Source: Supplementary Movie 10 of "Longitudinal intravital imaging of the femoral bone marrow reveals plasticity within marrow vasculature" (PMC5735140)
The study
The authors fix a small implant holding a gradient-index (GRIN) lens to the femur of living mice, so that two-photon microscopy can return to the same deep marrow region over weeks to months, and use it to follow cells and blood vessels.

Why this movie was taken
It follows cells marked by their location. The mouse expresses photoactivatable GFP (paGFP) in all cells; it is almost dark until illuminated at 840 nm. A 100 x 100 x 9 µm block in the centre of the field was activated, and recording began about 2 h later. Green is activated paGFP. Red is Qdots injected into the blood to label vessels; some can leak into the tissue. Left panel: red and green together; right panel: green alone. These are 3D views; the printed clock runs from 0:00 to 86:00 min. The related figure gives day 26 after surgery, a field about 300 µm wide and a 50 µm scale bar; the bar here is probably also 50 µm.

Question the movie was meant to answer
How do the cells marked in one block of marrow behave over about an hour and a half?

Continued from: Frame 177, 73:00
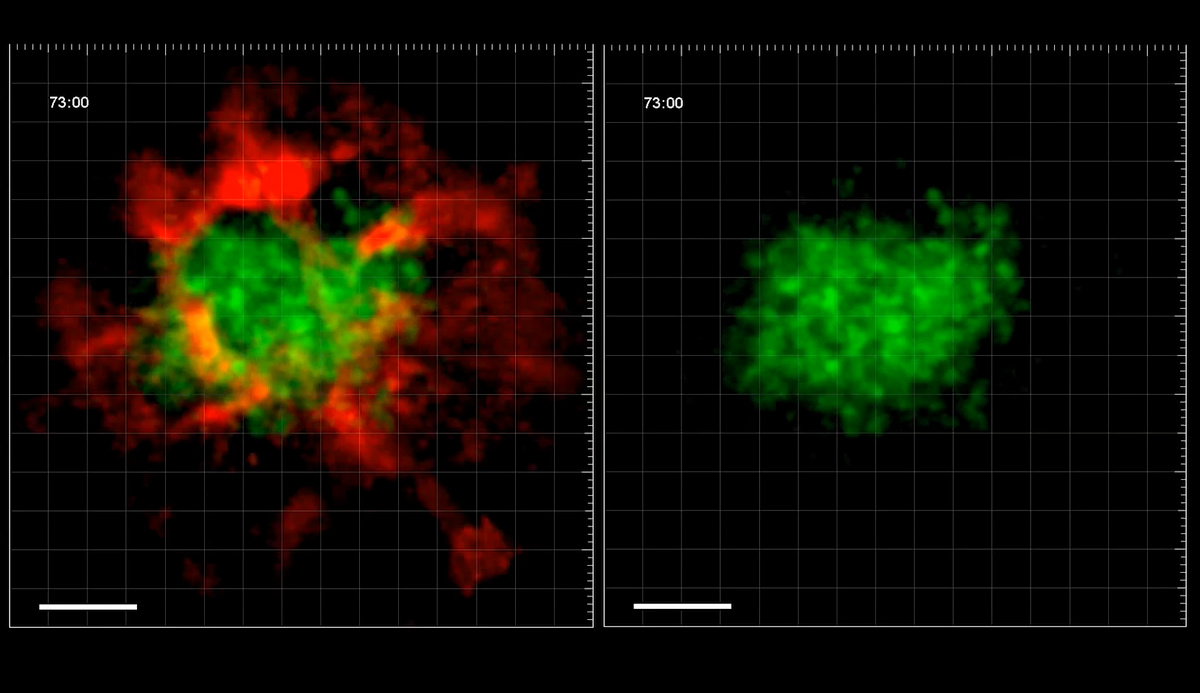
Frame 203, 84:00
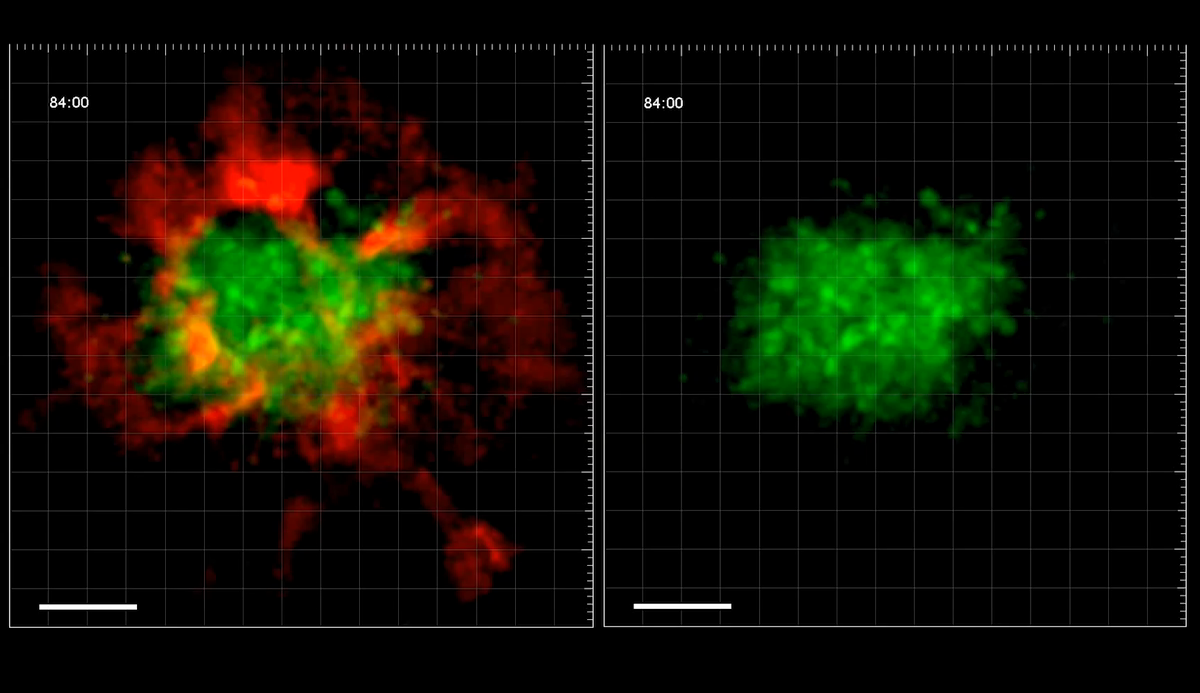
A second marked cell now passes across a vessel's profile, while the population as a whole remains resident after 84 minutes. A bright paGFP-positive cell lies against the lower edge of the right-hand vessel at 77:00–80:00. It then moves about 13 µm in three minutes, over the Qdot signal at 81:00–82:00, and reaches the vessel's opposite edge at 83:00, beside the Qdot-poor pocket, where it remains at 84:00. About 4 µm per minute is typical of crawling marrow lymphocytes; marrow B cells average 3.6–3.8 [PMC11466647]. Because it stays bright throughout and comes out on the marrow side, it probably crawled over or under the vessel rather than entering flow. The other bright spot at that vessel at 82:00 is a separate cell that keeps to the upper edge.

The cell in the Qdot-poor pocket and the one just behind it remain a distinct pair almost in place. Two cells held close together are therefore likelier than one stretched cell, probably through adhesion to stroma or a long pause. The bright rounded cell inside the cluster is distinct again from 74:00, so it had not left.

New specks beyond the left margin are less secure departures. At least one also carries Qdot-channel signal, as does a transient speck below the cluster, suggesting autofluorescence or Qdot-laden phagocytes. A spot is again visible over the upper vessel, but about 14 µm from where the earlier one faded; it could be that cell displaced along the vessel or another one. The upper-left vessel strengthens at 77:00–81:00 and then weakens, so depth shifts continue.

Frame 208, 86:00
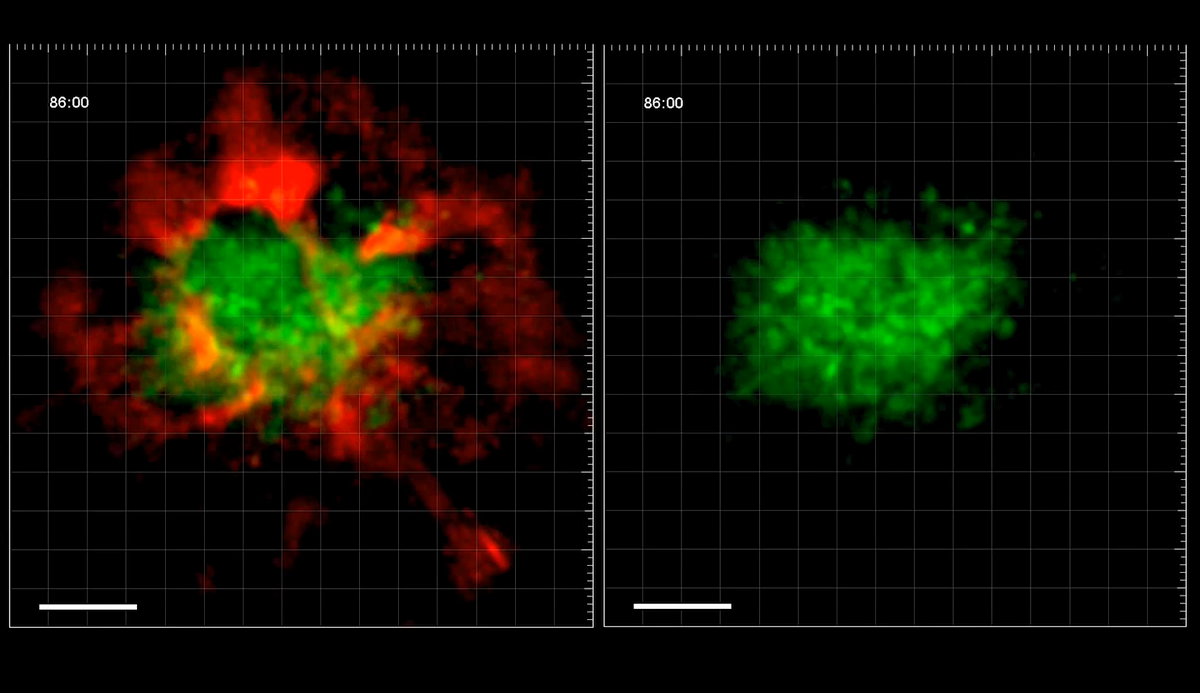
The marked cells end the recording much as they began, as a mostly resident population with individual movement at its edge. The cluster still spans roughly 145 by 110 µm, and the paGFP signal inside its starting outline is only about 5% lower than at 0:00. Because paGFP was activated only once, unmarked newcomers could not have maintained this signal, so most marked cells must have stayed within the neighbourhood. They have not simply stayed put, however, as far as the interior shows: its pattern of bright and dark cells no longer resembles that at 0:00, while the vessels are still recognisable. Cells shuffling within the block could do this, as could slow creep of the imaged depth. Dense packing would hide individual exchanges.

In the last two minutes, the bright cell that crossed the right-hand vessel stays at its upper edge, edging 2–3 µm farther into the Qdot-poor pocket, and the pair already there keeps its place. The specks beyond the left margin are gone, so they were not sustained departures. A thin vessel profile crossing the cluster becomes more continuous, probably through another depth shift rather than vessel growth.

Local retention alongside sporadic motility fits marrow in which adhesion and crowding confine most cells. Exit into blood remains possible for the earlier circled cell, but unproven.

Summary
Bone marrow packs blood-forming and stromal cells between thin-walled vessels; in marrow generally, adhesion and crowding hold many cells in place while others crawl or enter the blood. Here, paGFP activated once in one block marks cells by position, not type. At 0:00, about 2 h after activation, the marked cells form a dense cluster roughly 145 by 110 µm, bordered and crossed by Qdot-filled vessels. At 86:00 its size is almost the same and its paGFP signal only about 5% lower, so most cells stayed in their neighbourhood, although the pattern of cells inside it changed.

Movement was individual. One marked cell pushed out of the margin at 23:00–25:00, lingered beside a vessel, reached its lower edge by 41:00, overlapped its Qdot profile at 42:00, lost most of its brightness and was gone by 49:00. Another went about 13 µm out and came back between 53:00 and 63:00. One shifted about 9 µm in the pocket beside the upper-right projection at 59:00–62:00, then paused. A fourth crossed the right-hand vessel's profile at 80:00–83:00 and stayed bright on the far side. Vessel profiles changed repeatedly, probably through depth shifts, so not every appearance or loss is migration.

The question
The movie answers the question partly. Over 86 minutes, marked cells mostly remain local while a few at the edge move singly, with pauses. The frames at 0:00 and 86:00 show retention clearly: cluster extent and position hardly change. Those at 24:00, 26:00, 41:00 and 42:00 show the best single-cell excursion, and its absence by 49:00 allows entry into blood without proving it. The movie cannot give the fraction that moved, because packing hides exchanges within the cluster and cells can leave the imaged depth. It does not identify lineages. The first 2 h after activation lie outside this movie; another of the paper's movies covers them without vessels and shows the straight-sided block loosening at its edges.

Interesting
1. Two cells met the same right-hand vessel with different outcomes. The circled cell overlapped it, dimmed, held still and vanished, as adhesion followed by transendothelial exit might look; confidence is low. The cell at 80:00–83:00 crossed at about 4 µm per minute without dimming, as a cell crawling over or under the vessel would. Faster, finer-depth imaging with labelled endothelium, with and without integrin or CXCR4 blockade, would separate the two.

2. The outline is stable but the interior is not. The cell pattern resembles itself strongly after 1 minute (correlation 0.8), weakly after 30 (0.3) and hardly at all after 80 (0.1), while the vessel pattern keeps about 0.5. Cells may exchange places within the block without leaving it; slow depth creep could contribute, since vessels are coarser and less sensitive to it. Confidence is moderate that the pattern changes, low in the cause. Sparse activation of single cells, or a fixed-marrow control, would test it. The cluster's extra width is probably not early migration, because the block was already about 150 µm wide two hours earlier.

3. Qdot signal at the far end of the lower-right vessel widens about sixfold in area, gradually from about 48:00 to 70:00, and persists with a bright streak inside at 86:00. Patchy signal around the cluster's lower margin also rises, while the right-hand vessel dims and fragments at the lower left fade. Local leakage, altered perfusion or uptake by phagocytes could explain the gains; a slow tilt or depth drift would explain gains and losses together. The change is clear but its cause is not. Larger-volume imaging with a high-molecular-weight dextran, plus endothelial and macrophage labels, would distinguish them.

